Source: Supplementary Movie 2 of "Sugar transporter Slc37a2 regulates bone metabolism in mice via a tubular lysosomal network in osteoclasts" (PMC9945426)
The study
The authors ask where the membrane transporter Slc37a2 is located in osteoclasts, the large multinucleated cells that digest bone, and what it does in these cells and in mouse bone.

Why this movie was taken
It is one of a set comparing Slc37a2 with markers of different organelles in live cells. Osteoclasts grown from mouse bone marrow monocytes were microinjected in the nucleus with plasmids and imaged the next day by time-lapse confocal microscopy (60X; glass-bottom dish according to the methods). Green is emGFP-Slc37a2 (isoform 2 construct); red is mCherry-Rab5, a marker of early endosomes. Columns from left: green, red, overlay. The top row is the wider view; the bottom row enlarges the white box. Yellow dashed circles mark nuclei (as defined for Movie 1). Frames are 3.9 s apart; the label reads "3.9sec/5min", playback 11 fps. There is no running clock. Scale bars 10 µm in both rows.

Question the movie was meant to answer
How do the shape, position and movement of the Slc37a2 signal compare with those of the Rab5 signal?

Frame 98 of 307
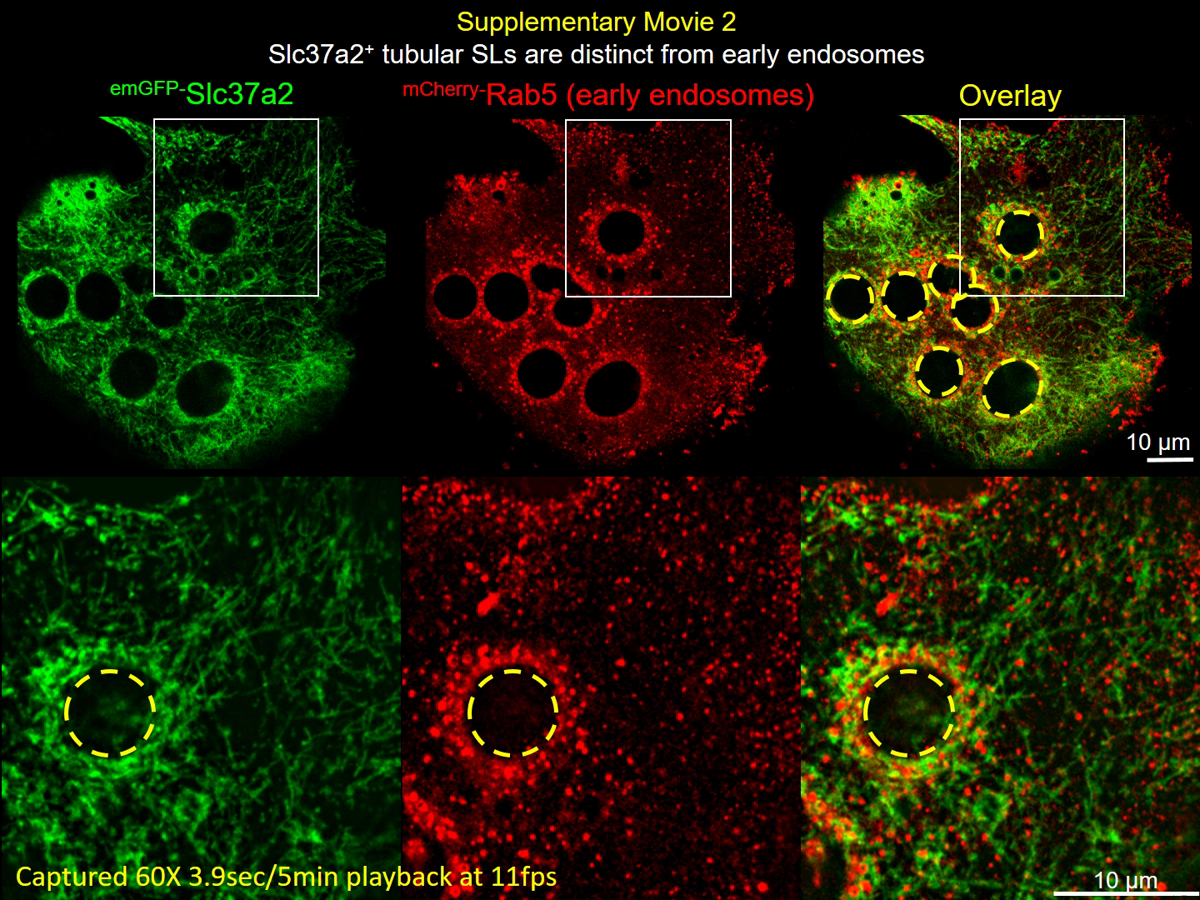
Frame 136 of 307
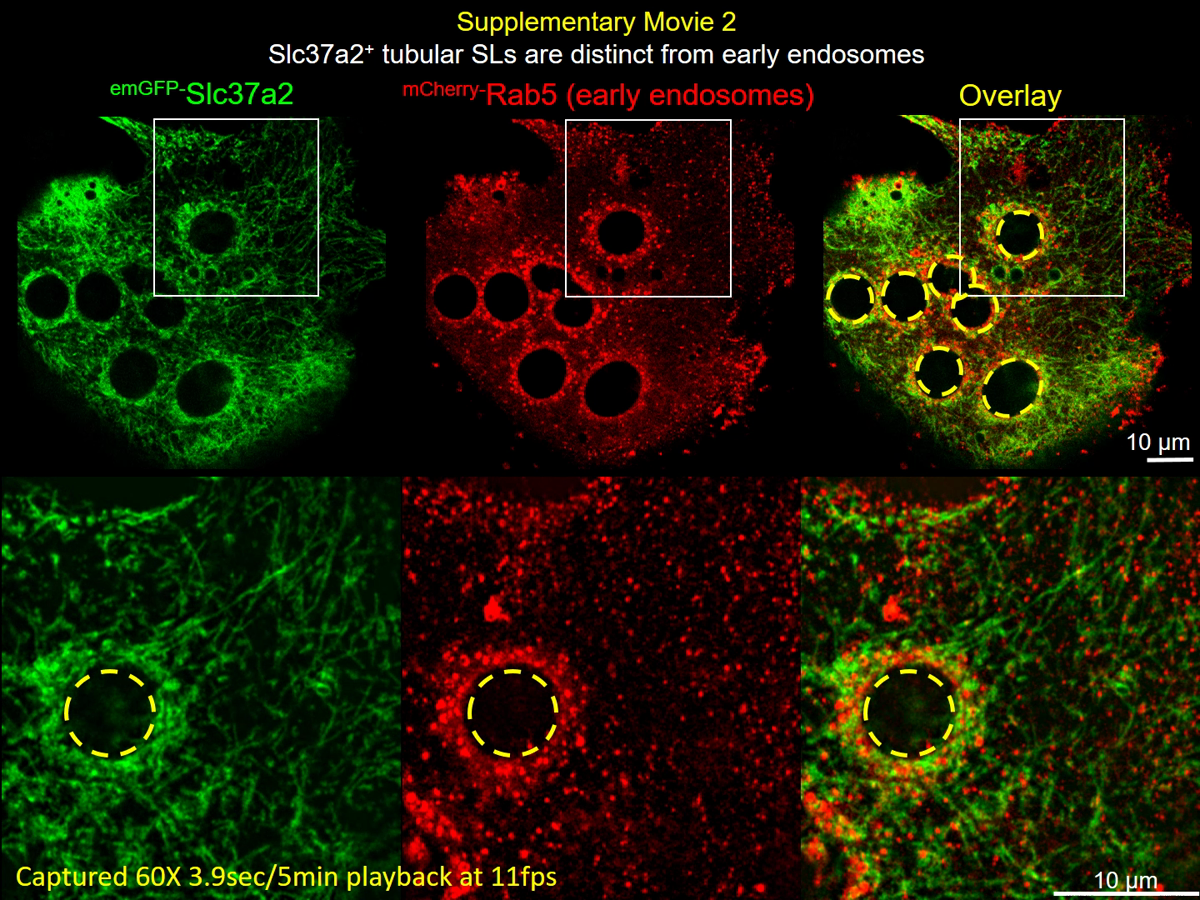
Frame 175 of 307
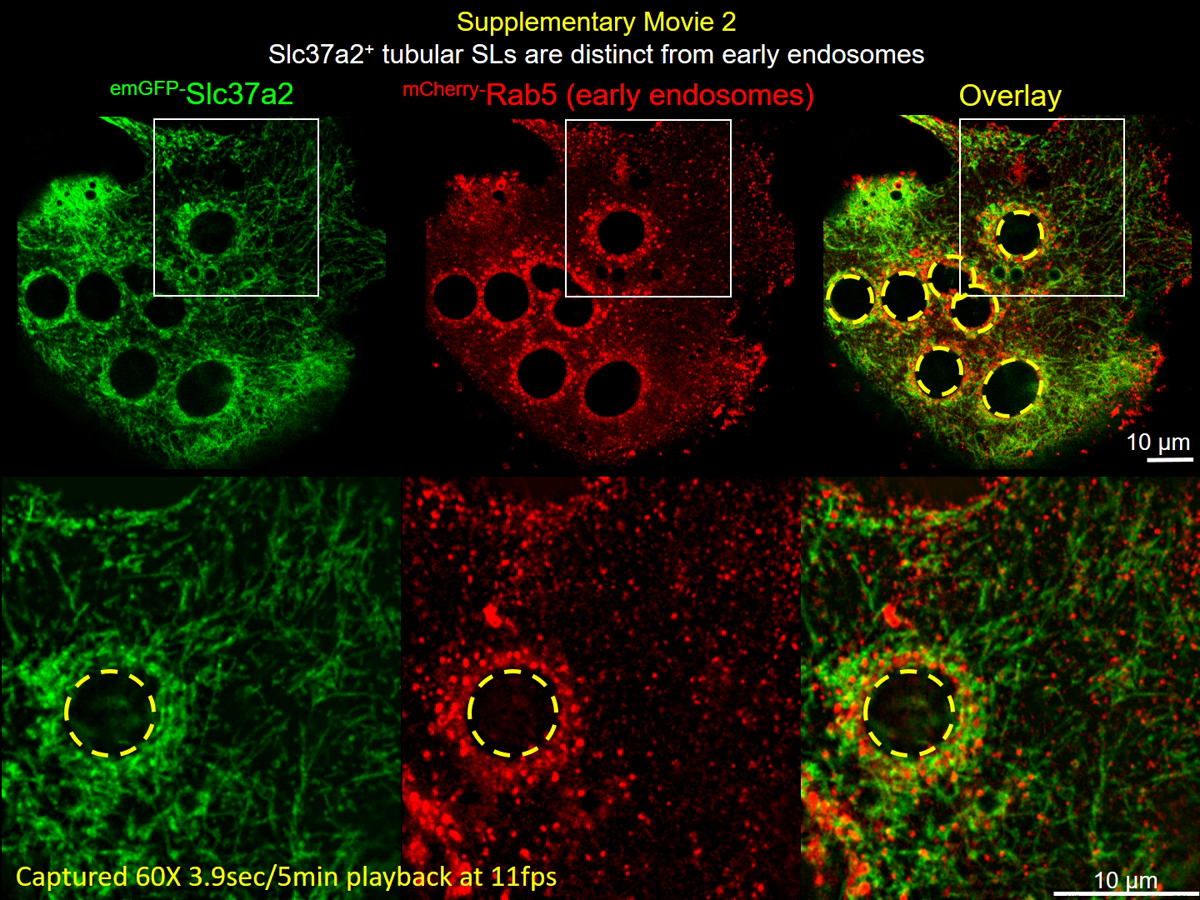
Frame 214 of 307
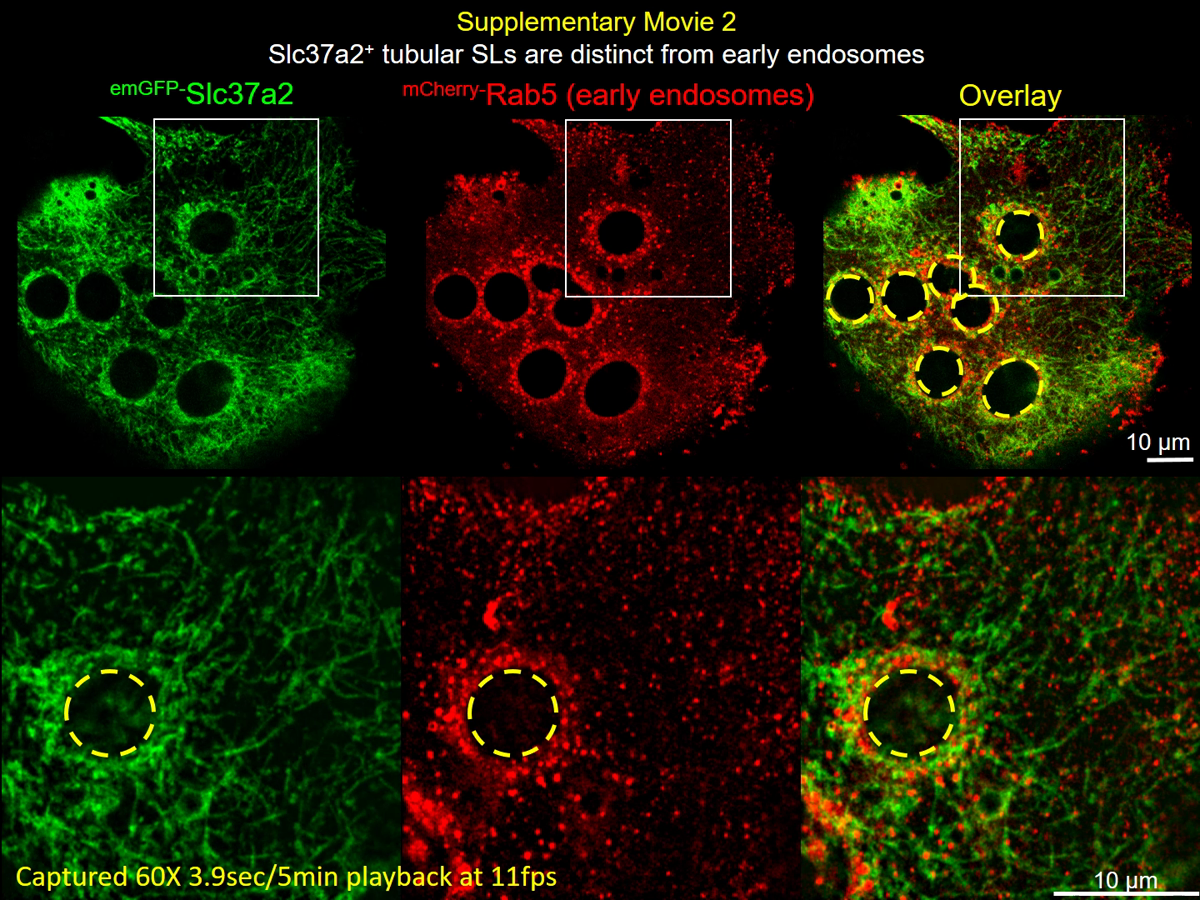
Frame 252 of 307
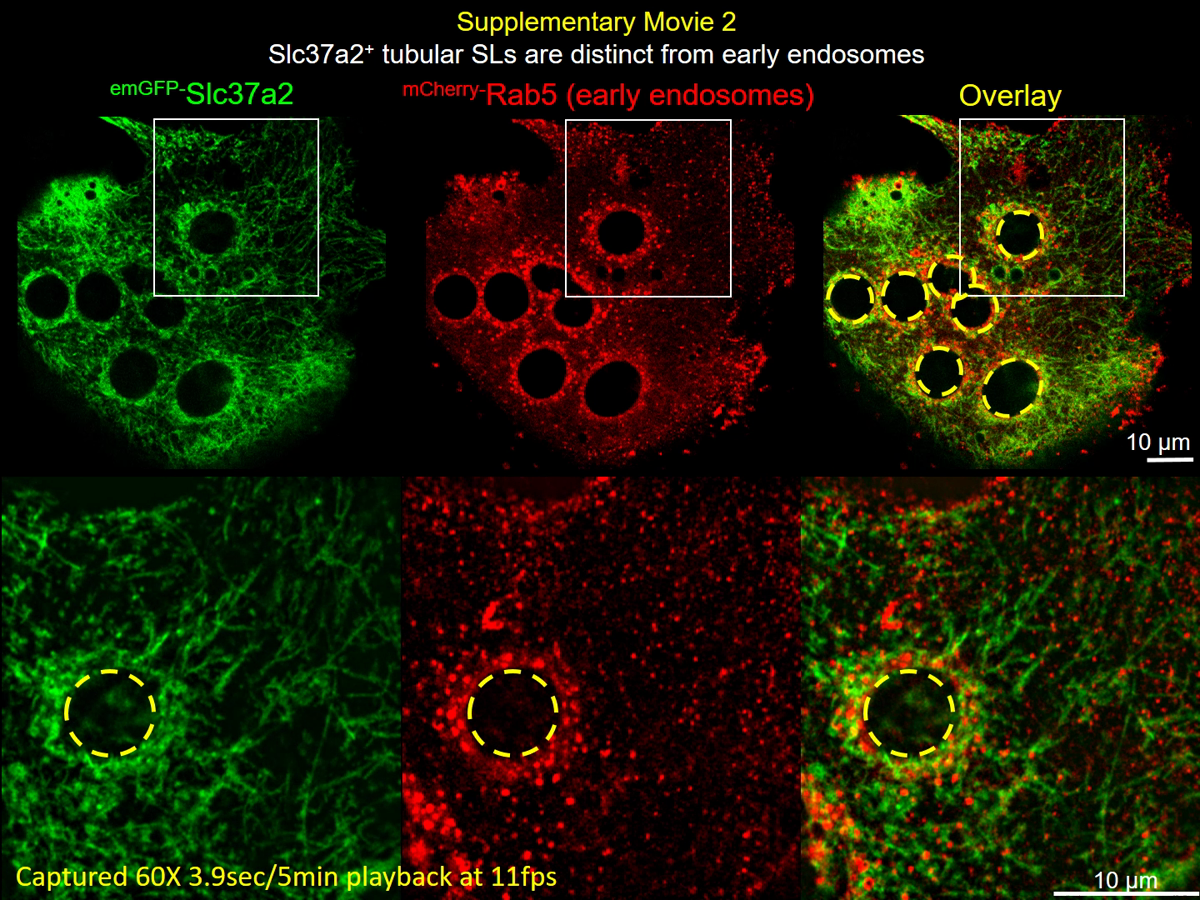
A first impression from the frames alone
Several Rab5-Slc37a2 encounters may recur at one fixed site. The notes treat these as separate events: a Rab5 line on an Slc37a2 tubule (frames 70-95), an Slc37a2 knot with a small ring (around 136-157), and a branched Rab5 figure (around 208). On the contact sheets, Rab5 haze or short figures appear at nearly the same place near frames 79, 175, 200-214 and 291, and the Slc37a2 knot lies at or close to it. If the site is truly fixed, a lasting structure such as a microtubule crossing, an ER contact or a rounded lysosome could act as a hub where early endosomes dock on the tubular network. Such a hub could explain how the two compartments stay mostly separate yet sometimes meet. The positional match was judged by eye from reduced images, so it could be chance in a crowded field.

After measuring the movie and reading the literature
Two cell compartments gather at one lasting spot
In one bone-digesting cell, tubular lysosomes and early endosomes both became unusually dense around one fixed micrometre-sized spot for several minutes, yet overlapped there no more than crowding alone predicts.

What could not be shown comes first. No other opened movie carries Rab5, so this is one site in one cell. Separate recurring encounters are not supported, and docking is not supported.

What holds is a lasting joint density. The movie has 111 distinct images and almost no drift; its scale bars disagree, so a pixel is roughly 0.07-0.10 µm. The upper row is a still, leaving the enlarged panel. From frame 70 to 296 both Slc37a2 and Rab5 are densest, relative to surroundings, near x,y = 320,190, at the 99.8th percentile of the periphery. The result survives other disc sizes and removal of haze. Sliding one map over the other never gives as strong a joint peak in 981 shifts. It is the top of 41 separated sites, though a second site nearer the nucleus is also dense in both. Before frame 70 the place is ordinary.

The pattern is one build-up, not repeated visits. Both signals start to rise after frame 70. Slc37a2 peaks near frame 134 and Rab5 near 200, a lag of about 100 s; one of 37 mismatched pairings does as well, so the order is only suggestive.

Of the three named events only the knot with its ring is clearly at the site. The Rab5 line is centred 2.4-4.3 µm away with one end nearer, and the branched figure at frame 208 lies 3.9-5.6 µm away, beyond the stated refutation limit.

Overlap at the site matches that expected after shifting time, and bright signals overlap less than expected. Adding a single overlapping punctum per image is detected, and the test is positive at 58% of other positions, so the null result means something. Rare or unresolved contacts remain possible.

I favour local crowding or converging tracks beside a rounded lysosome. That is inference: the paper's nocodazole result ties the tubules to microtubules, but tubules here are not clearly radial, and puncta counts and patch persistence are unremarkable. A thicker or refocused patch is the main rival, since dim signal also rises. A centrosome is possible but unmarked.

The paper says tubules closely intersect early endosomes yet are distinct, and its authors told a reviewer the orange overlay in this movie is mainly coincidental. The test at this site agrees; field-wide association elsewhere is unexplained and may include bleed-through. The nearest known case is the pericentriolar organelle cloud of macrophages. New here is only one peripheral example, needing z-stacks with labelled microtubules and pericentrin.

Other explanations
(1) Local thickness or focus change (about 0.25). For: dim signal also rises (25th percentile, disc over surround: 2.3-3.0x Slc37a2, 3.3-4.0x Rab5). Against: excess survives haze removal and the channels peak about 66 frames apart. One optical plane cannot settle it. 
(2) Centrosome-like microtubule centre (about 0.12). For: osteoclasts have such asters. Against: weak radial order, ordinary before frame 70, no marker. 
(3) Docking or fusion hub, as proposed (about 0.06). For: a Rab5 line ends near the site and puncta linger by eye. Against: overlap at or below time-shifted level at five thresholds with a working spike-in control. Rare or sub-resolution contact is not excluded. 
(4) Chance (about 0.12). For: one site, chosen by eye, in one cell; a second site is moderately dense in both channels; mismatched traces can match the lag correlation. Against: 0 of 981 shifts. 
Bleed-through was not measured with single-label cells; different time courses make it unlikely as the whole cause here, but it could feed the field-wide overlap.

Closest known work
PMC10354229 (opened by passages) is nearest: endolysosomes gather in a pericentriolar organelle cloud in macrophages, where compartments tend to tether and fuse. Differs: perinuclear, with centrosome context; here peripheral and unlabelled, with no extra overlap. What is left as new: one peripheral joint density site in one osteoclast. 
PMC9945426 (source, opened by passages): close intersection, called coincidental; no fixed site. 
PMC12863296 (opened by passages): centrosomal and nuclear-envelope microtubule centres coexist in osteoclasts. 
PMC10681980 (opened by passages): CCR5 controls centrosome clustering and lysosome position in osteoclasts. 
PMC8316374 (opened by passages): SNX19 ties endolysosomes, some RAB5A-positive, to ER and slows them; other cells. 
PMC11151095 (opened by passages): late endosome-lysosome kissing and tubulation of swollen endolysosomes; not Rab5 at a fixed site.

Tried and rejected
Ring detector fired over most of the field. Ring patch tracking no better than other patches. Radial alignment not significant. Wide view is a still. Docking test negative with working positive control. My first draft said plainly that Slc37a2 came first; both rise from frame 70 and the lag has a 1 in 37 mismatch match, so this is now only suggestive. Two early scripts failed and were rerun.

